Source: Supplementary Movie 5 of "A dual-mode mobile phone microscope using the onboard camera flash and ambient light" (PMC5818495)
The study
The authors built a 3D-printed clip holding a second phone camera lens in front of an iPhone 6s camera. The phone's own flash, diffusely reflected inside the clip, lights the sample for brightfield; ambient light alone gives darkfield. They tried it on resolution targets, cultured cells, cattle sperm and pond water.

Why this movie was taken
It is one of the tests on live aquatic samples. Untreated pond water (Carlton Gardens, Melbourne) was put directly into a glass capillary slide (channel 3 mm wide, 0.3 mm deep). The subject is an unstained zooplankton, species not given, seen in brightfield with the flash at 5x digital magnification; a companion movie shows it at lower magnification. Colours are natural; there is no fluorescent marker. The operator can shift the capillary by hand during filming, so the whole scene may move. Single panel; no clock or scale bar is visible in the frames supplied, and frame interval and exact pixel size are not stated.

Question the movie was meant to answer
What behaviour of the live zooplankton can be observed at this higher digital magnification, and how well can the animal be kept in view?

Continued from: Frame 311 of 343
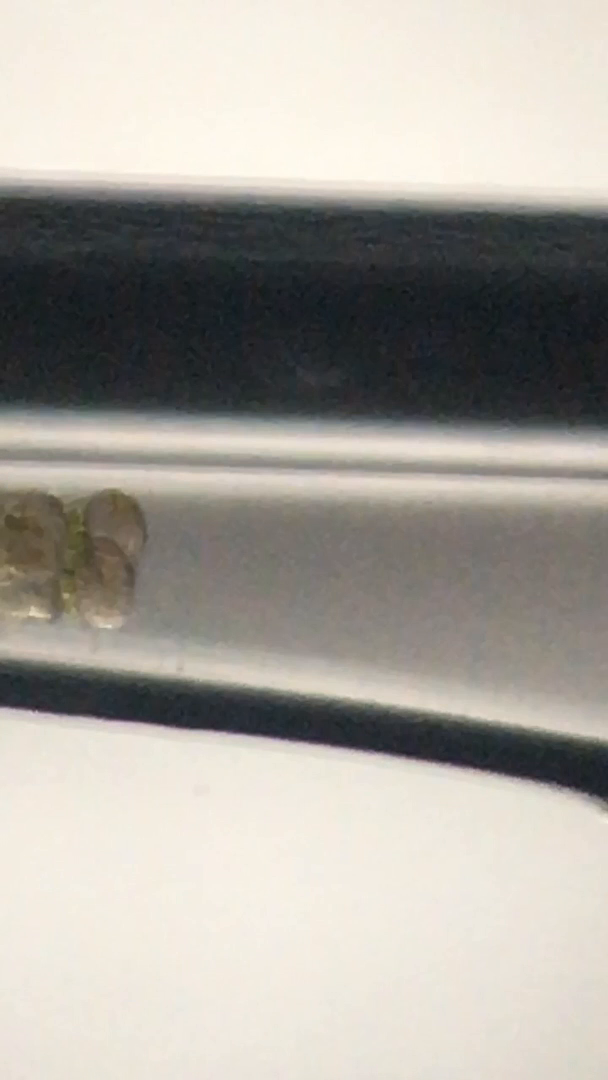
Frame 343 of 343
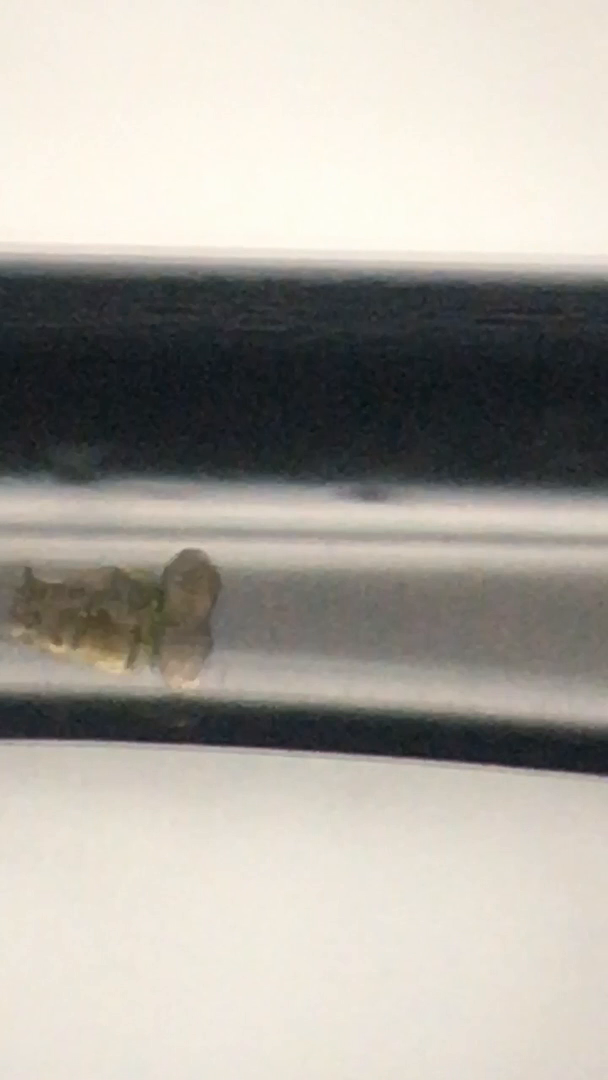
The animal keeps swimming head-first through a passage its eggs now almost span, but more slowly than before. Measured against specks fixed on the wall, it gains only about half a body length (eggs included) every five frames from 327 to 343, one length per ten frames, compared with one per seven in open water. Travel is still smooth, so thrust is continuous; the slowing is what extra drag from the nearby surfaces would produce, though weaker ciliary effort or water flow could contribute. Its brief slide back into view between 316 and 332 is the capillary moving, not the animal reversing.

Rolling continues: one egg hides the other at 316, they part by 322 and 327, nearly merge at 338 and part again at 343. The rear swings toward the meniscus by 327, again fitting helical wobble. One egg reaches the bright fringe there, so light contact is possible; its pale look is probably refraction.

The front is ragged at 343, but its lobes and cilia are not distinct, so an open corona is inferred from the continued travel. Both eggs remain attached to the end. Overall, the movie supports a rotifer that withdraws, sweeps its foot, reopens and swims by rolling, kept in view only intermittently by manual tracking.

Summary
The animal is probably a female brachionid rotifer carrying two eggs. In rotifers generally, a ciliated corona both propels the body and gathers food, retractor muscles pull it into the stiff lorica, and fluid pressure pushes it out again. Neither ciliary beating nor feeding is resolved here.

Until frame 67 she holds her place while her coronal lobes change shape. By 69 the head is withdrawn. While shut, she sweeps a transparent process, probably her foot, around beneath the trunk (86–93) without losing her place, so the foot is not anchoring her then. Bristles re-emerge by 109 and the head is fully out at 121, when she lurches forward and rolls. She turns repeatedly within a small area to about 160, her rear swinging as widely as her middle, then breaks away at 161–169 and leaves view by 173.

Back in view, she travels head-first at about one body length per seven frames through 259, rolling once in about 30 frames. She turns alongside the probable channel wall by 268 and continues between wall and meniscus to 343, slowing to about one length per ten frames. Steady progress suggests continuous ciliary thrust, and the swinging axis suggests a helical path. Both eggs stay attached.

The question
The movie answers this partly. Behaviour at this magnification is clear at whole-body level: withdrawal (67–69), foot sweeping (86–93), reopening (109–121), turning (131–160) and sustained rolling travel (187–343). Head bristles, individual eggs and the trunk's changing profile are visible, notably at 259 and 289, and the foot only briefly. Ciliary beating and feeding currents are not, and species is unsettled.

Tracking works well while she stays in place, but only intermittently once she swims: she is lost by 173 and again by 278, her head leaves view by 308, and it is near the edge at 343. Hand shifts of the capillary also mask her travel, so displacement must be measured against debris, droplets or wall marks. Without a stated frame interval, absolute speed cannot be obtained. If the companion movie shows the same animal, its 3 mm channel puts her at very roughly 0.2 mm with eggs, within reach of Brachionus (100–200 µm without eggs in one species; PMC9404713).

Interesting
First, withdrawal follows within a frame of a tiny swimmer passing about a quarter of a body length from the head, which then stays closed for roughly 35–40 frames while the foot sweeps. This could be a touch or water-disturbance reflex, with the foot seeking a hold or clearing the surface. Confidence in withdrawal is high, moderate that the process is the foot, and low for trigger and purpose, because contact is unseen and handling vibration is possible. Controlled micropipette puffs and taps, compared with undisturbed animals, would test it.

Second, she slows by about a quarter between open water (to 259) and the narrowest passage (327–343), where her eggs nearly span the gap. Wall drag could account for it, or she may reduce thrust, or water flow may differ. Confidence is high for the slowing, low for its cause. Tracking egg-bearing and egg-free females in channels of different widths, with tracer beads and high-speed ciliary imaging, would separate these.

Third, green material persists between the eggs and rear trunk (259, 289, 343). It could be attached algae, foot tissue or gut contents seen through the body. Confidence in any identity is low. Chlorophyll autofluorescence, higher-resolution imaging and a period without algal food would help distinguish them.

